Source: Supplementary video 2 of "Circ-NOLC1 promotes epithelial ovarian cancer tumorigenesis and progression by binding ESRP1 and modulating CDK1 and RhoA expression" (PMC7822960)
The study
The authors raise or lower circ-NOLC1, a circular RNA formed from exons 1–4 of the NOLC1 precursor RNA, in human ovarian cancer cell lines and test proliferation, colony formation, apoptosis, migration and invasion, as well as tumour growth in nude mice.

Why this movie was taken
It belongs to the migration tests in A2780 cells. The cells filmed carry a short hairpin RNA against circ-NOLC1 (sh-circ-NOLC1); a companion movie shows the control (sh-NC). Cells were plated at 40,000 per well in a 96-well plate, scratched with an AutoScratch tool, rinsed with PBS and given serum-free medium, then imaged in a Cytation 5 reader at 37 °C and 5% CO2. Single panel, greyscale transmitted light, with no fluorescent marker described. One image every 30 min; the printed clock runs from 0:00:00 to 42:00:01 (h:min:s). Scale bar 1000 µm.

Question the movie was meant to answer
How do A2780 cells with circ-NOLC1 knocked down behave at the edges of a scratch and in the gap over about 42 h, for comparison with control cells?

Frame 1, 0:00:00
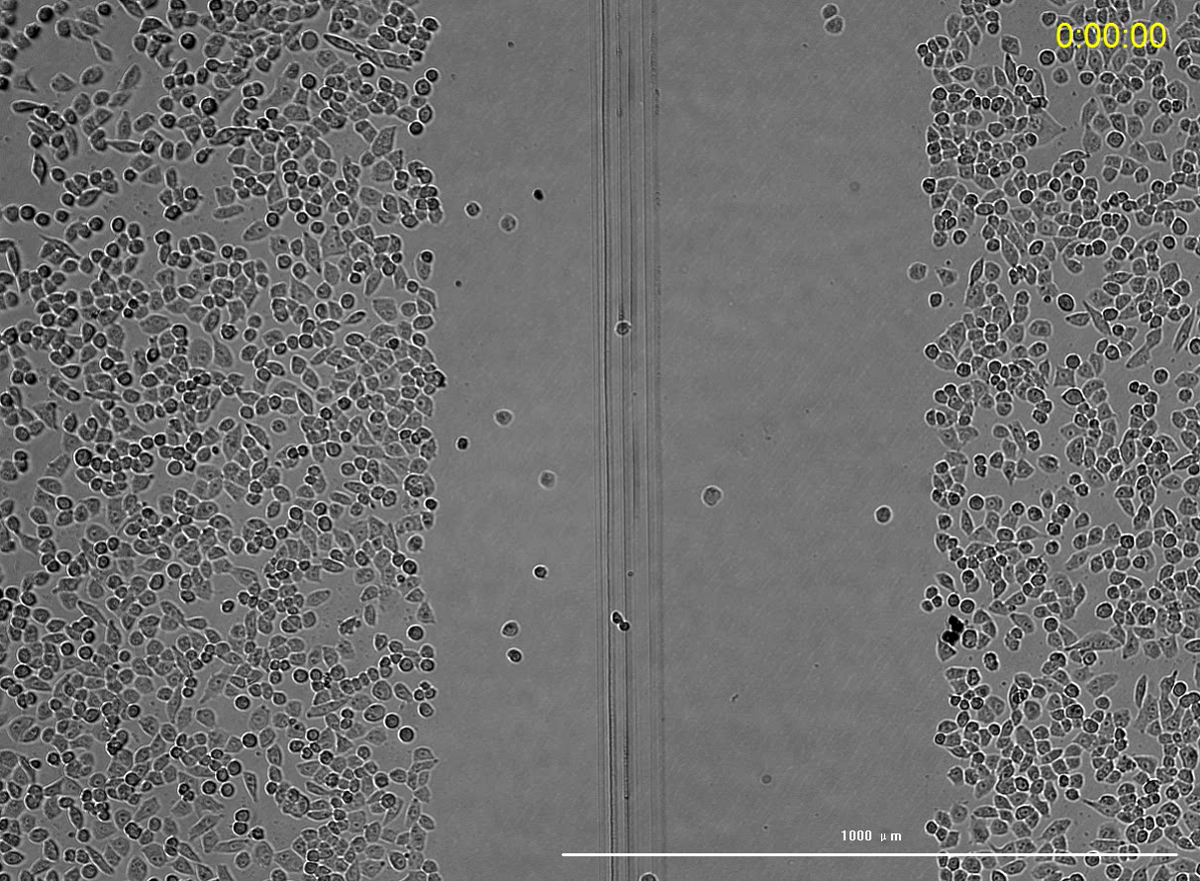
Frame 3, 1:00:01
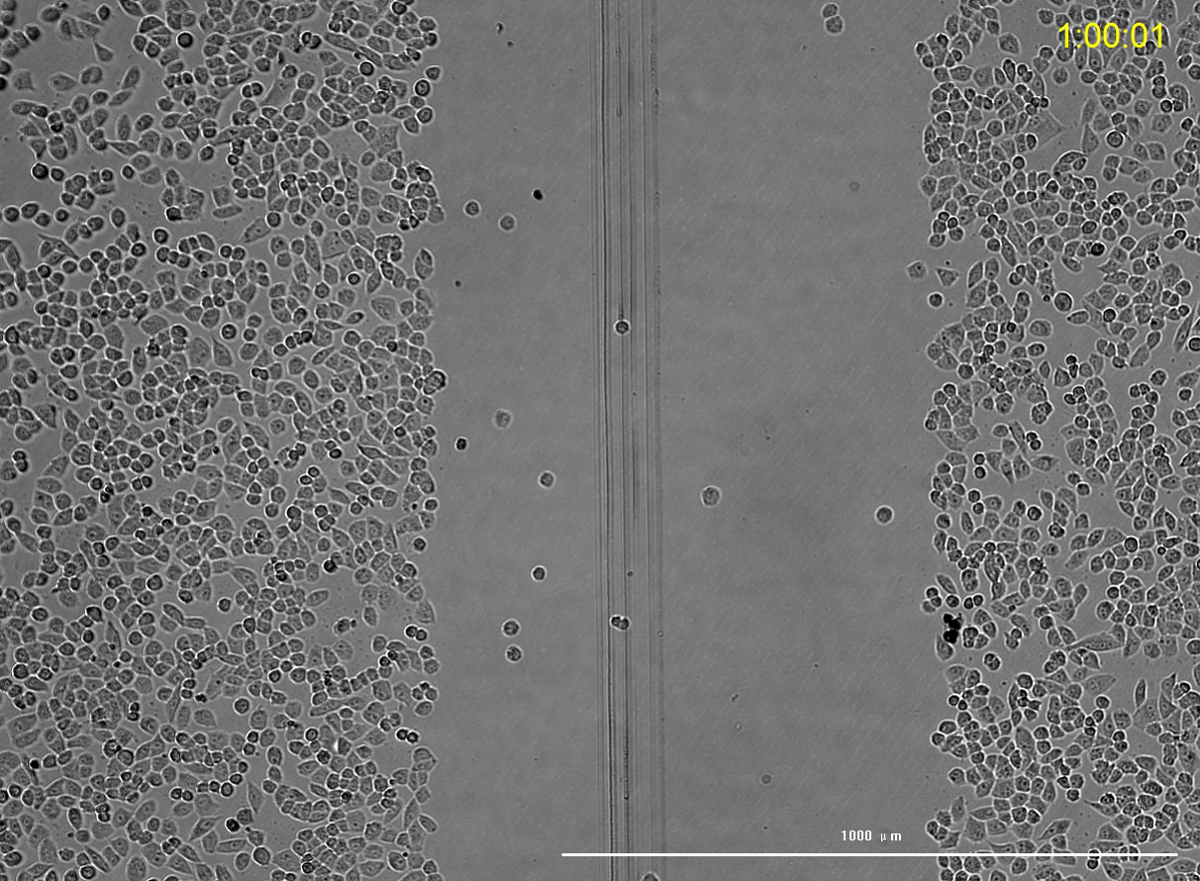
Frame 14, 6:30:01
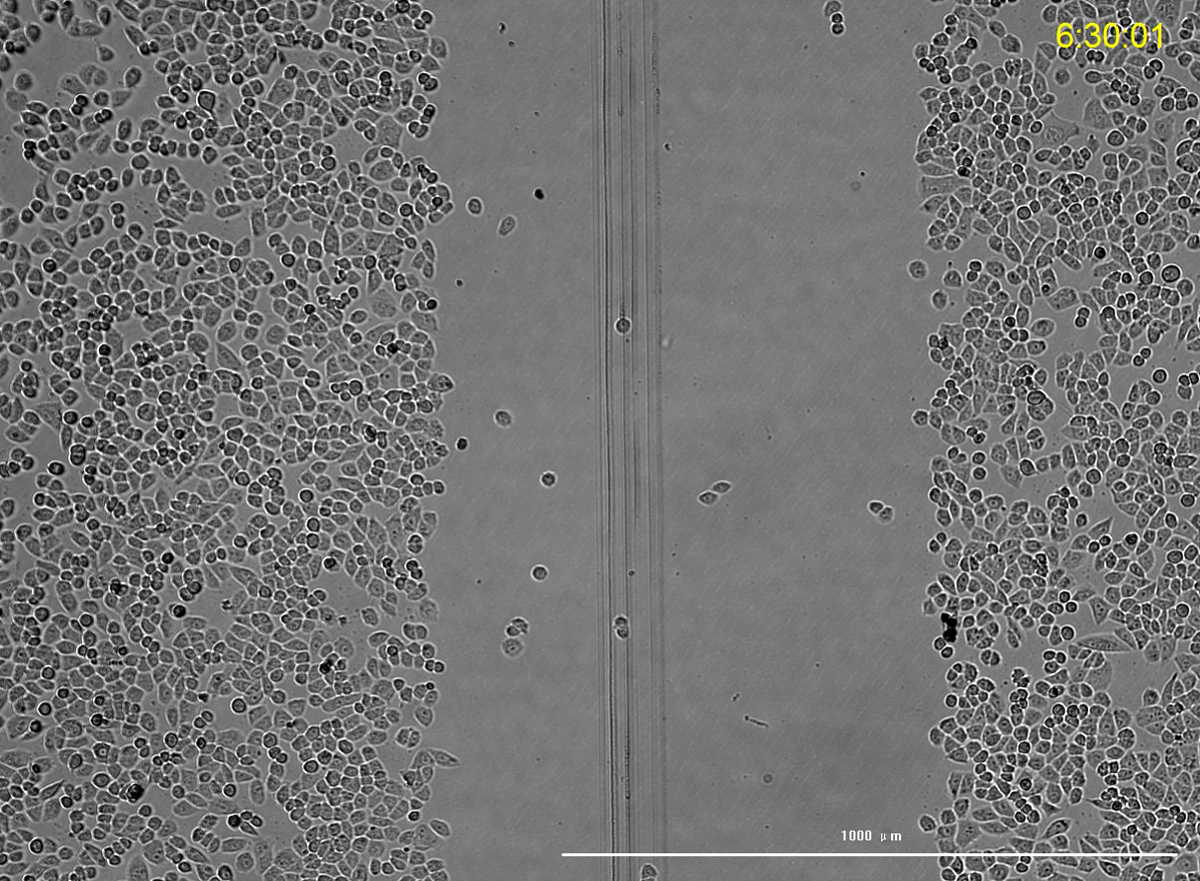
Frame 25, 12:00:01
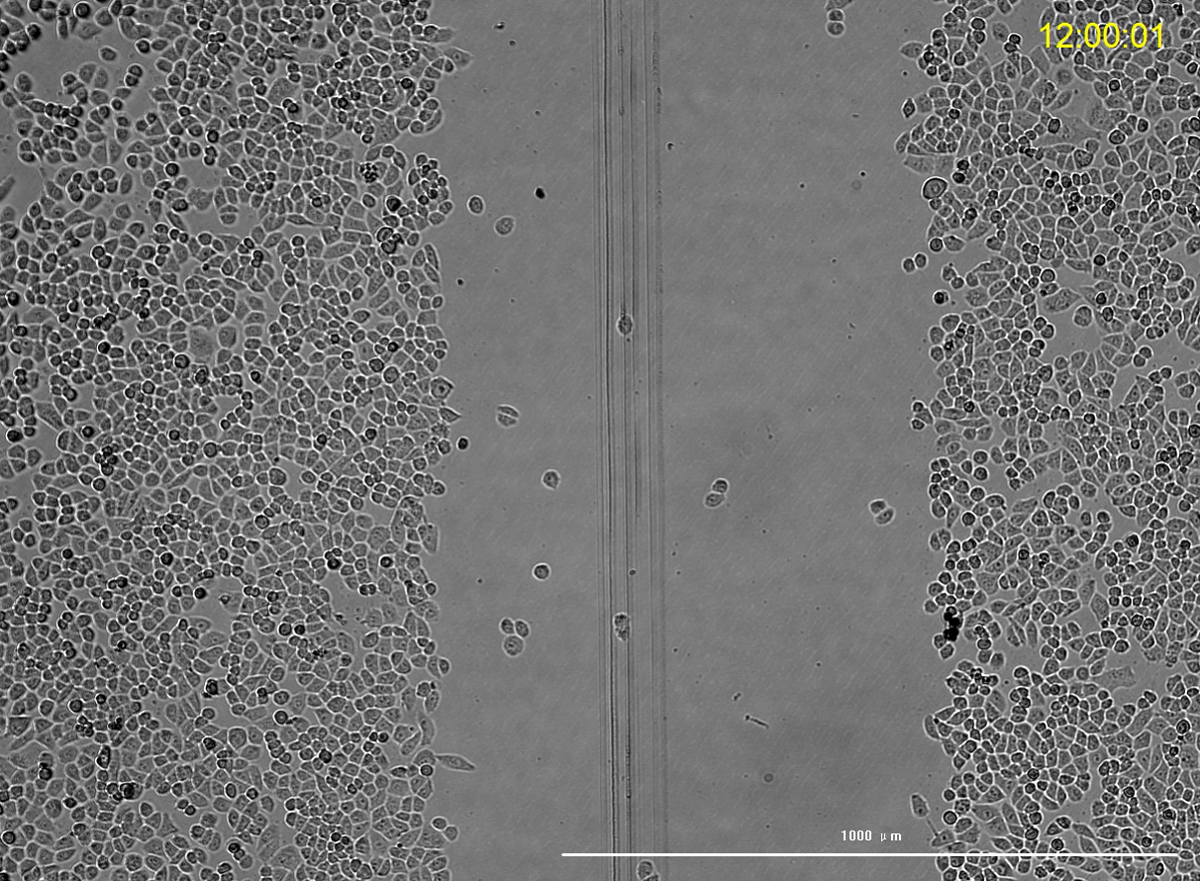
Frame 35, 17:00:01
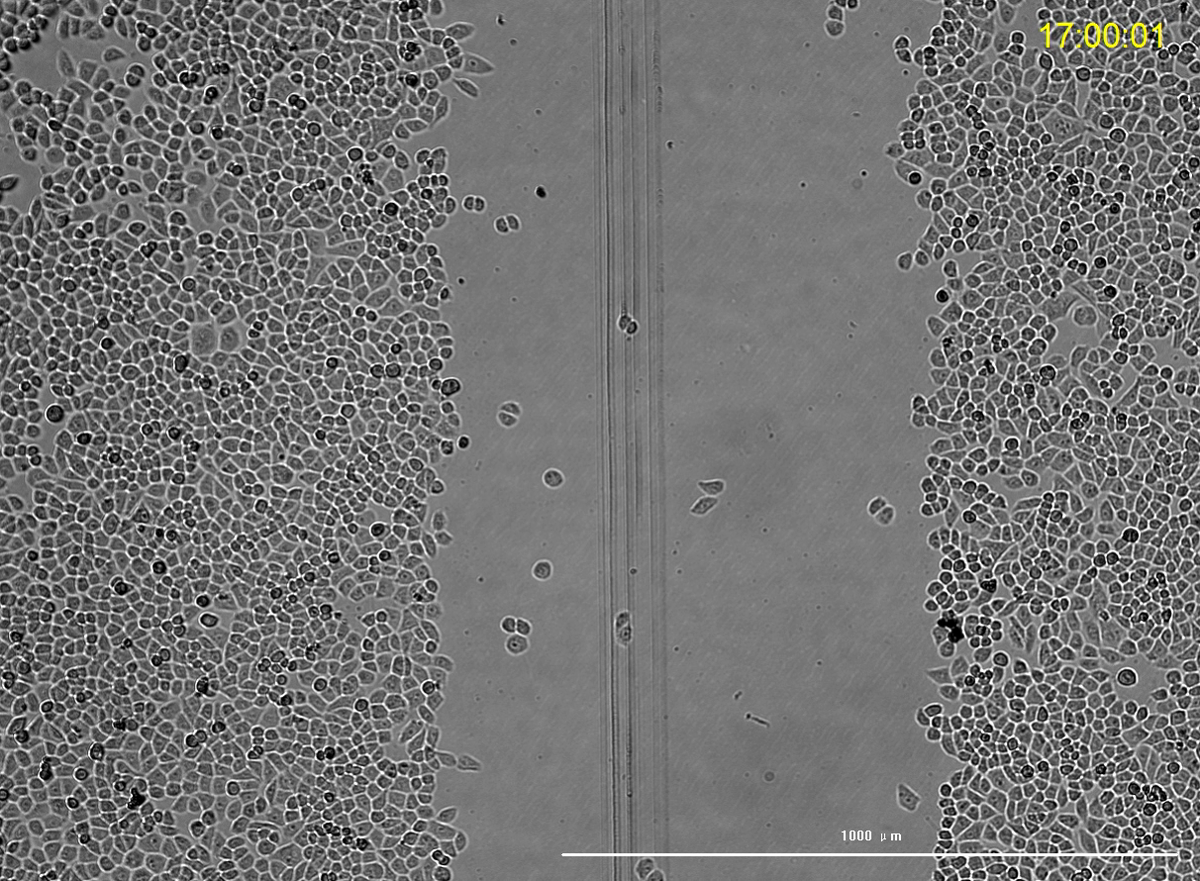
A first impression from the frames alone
Cells fill small internal pockets well before they make real progress into the scratch. Seen: a bare pocket roughly 100-200 µm across (my estimate from the sheets), present at 0 h, shrinks through 12 h and 17 h and is gone by about 22 h. Over the same time the scratch narrows only from about 0.8 to 0.75 mm, or roughly 25 µm per side. Edges facing the pockets therefore seem to advance faster than edges facing the wound, although both are free edges in the same medium and both layers carry the hairpin. Inference: knockdown cells may occupy nearby plastic competently, and something specific to the scratch may slow them. The tool may have stripped adsorbed serum proteins or cell-laid matrix, the edge cells may be damaged, or the pocket may simply be fed by cells from all sides. If so, slow wound closure would be partly a substrate or geometry effect rather than a pure motility defect.

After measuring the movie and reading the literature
Small holes close first because they are small
In one well of ovarian cancer cells, bare holes in the sheet fill within about a day while a wide scratch barely narrows, but the edges around the holes show no measurable speed advantage, so size and shape are enough to explain the contrast.

Two tests that the original idea needs were not done: correction for divisions at each edge, and a repeat with an insert or recoated plastic. What can be tested is whether edges facing pockets move faster than edges facing the scratch.

The contrast itself is real. In this one knockdown well, about 15% of the layer is bare at the start and under 1% at 22 h, while the gap goes from 832 to 746 µm. Of 104 pockets, 101 are at least 90% filled by 22 h, but only 14 of the 17 largest, and just 1 of those 17 at 12 h. One corner pocket is still open at 32 h.

The step from area to speed fails. I computed the inward displacement that explains each area loss, the same way for both edges. From 0.5 to 16 h pockets advanced 13.4 µm and the scratch edge 16.6; from 8 to 16 h, 10.4 and 9.5 (ratio 1.10, 0.72-1.65). None of five whole-field windows shows a significant pocket advantage, and the larger left sheet gives 0.95 (0.59-1.49) at 8-16 h. The right sheet leans the other way, 1.28 (0.92-2.75), so a local advantage there remains possible. Synthetic erosions were recovered within about 1.4 µm. Because no pocket point is more than about 50 µm from a cell, slow creep from all sides removes pockets and leaves a wide gap nearly unchanged. The single control well behaves alike, with 53 of 55 pockets filled by 12 h. Geometry suffices; what drives the creep is untested.

A side issue is the starting layer: 15% bare in the knockdown, 3% in the control. A 12 h shift aligns the gap curves (rms 4.5 µm), and cover including pockets ends similar. But constant slowing to 0.67 fits nearly as well, the knockdown remains slower by clock time at 22-42 h (8.3 against 10.5 µm/h), and the lag that matches bare fraction fits worse. Local bareness also failed to predict local advance. With one well each, unequal confluence is a concern, not a demonstrated cause. Fig. 4E ranks the lines as my wound-only index does; including pockets reverses my ranking, but the paper's index definition was not found.

The paper does not discuss pockets in the passages read. The nearest opened work, PMC3167843, already notes that early spreading can heal small wounds and separates free space from damage. The finding is ordinary geometry, with a minor new measurement.

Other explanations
1. Scratch-specific slowing (stripped matrix, damaged edge cells). For: stranded cells in the gap stay compact and divide nearly in place for hours (by eye, not tracked); right sheet ratio 1.28 at 8-16 h. Against: no whole-field or left-sheet advantage of pocket edges; a recess at the left scratch margin stayed open to about 24 h. As main cause about 10%; a smaller contribution is untested.

2. Segmentation or focus artefact. Focus affects 0-8 h areas. Filling is plain by eye, holds at three thresholds. About 5%.

3. Knockdown-specific behaviour. The control does the same. About 5%.

Side question, why the knockdown gap closes more slowly than the control: (a) a delay from a sparser start or (b) genuinely slower cells. These two wells cannot separate them: a 12 h shift fits with rms 4.5 µm over 30 h, but a constant 0.67-fold slowing with no shift fits almost as well (rms 7.4 over 0-30 h, 8.9 over 42 h). See novel_case for the results against (a).

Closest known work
Nearest opened: PMC3167843 (passages). It separates free space from abrasion damage in epithelial sheets, and says fast early spreading can account for healing of small wounds. Same question and same idea that small gaps close quickly; differs in enzymatic denudation and in not comparing natural pockets with a scratch in one field. What remains new here is only that measured comparison in one A2780 knockdown well and its control, a minor addition.
PMC4506581 (opened, passages): PC-3 scratch assay with logistic filling behind the front and separate motility and proliferation; no pocket edge speeds.
PMC4185435 (opened, passages): model-based scratch analysis from confluence; no pockets.
PMC12527913 (opened, one passage): curvature-dependent closure mode in micropatterned and natural gaps; no comparison with a scratch in the passage read.
PMC8064576 (opened, one abstract passage): scratch versus barrier removal; no pockets.
PMC4510701, PMC4208362, PMC5990758: search results only, not opened. Published dependence of scratch assays on initial confluence is recalled from memory and was not retrieved: a lead only.

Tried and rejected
Local-variance segmentation lost small pockets to halos and was dropped. Area/perimeter speeds in short windows were too noisy before 8 h. Cell counts were used only early (about 860 knockdown vs 980 control per mm2 at the start); later they fall because dense cells merge. Bare area behind the front did not predict local advance. My first draft excluded a twofold pocket advantage: the split by side shows that this holds for the whole field and left sheet at 8-16 h but not the right sheet alone. The first draft also leaned on the 12 h lag; a no-lag scaling model fits nearly as well, so I lowered that probability from 0.4 to 0.25. Not measured: divisions per edge, single-cell tracks. Not possible: insert or recoating.

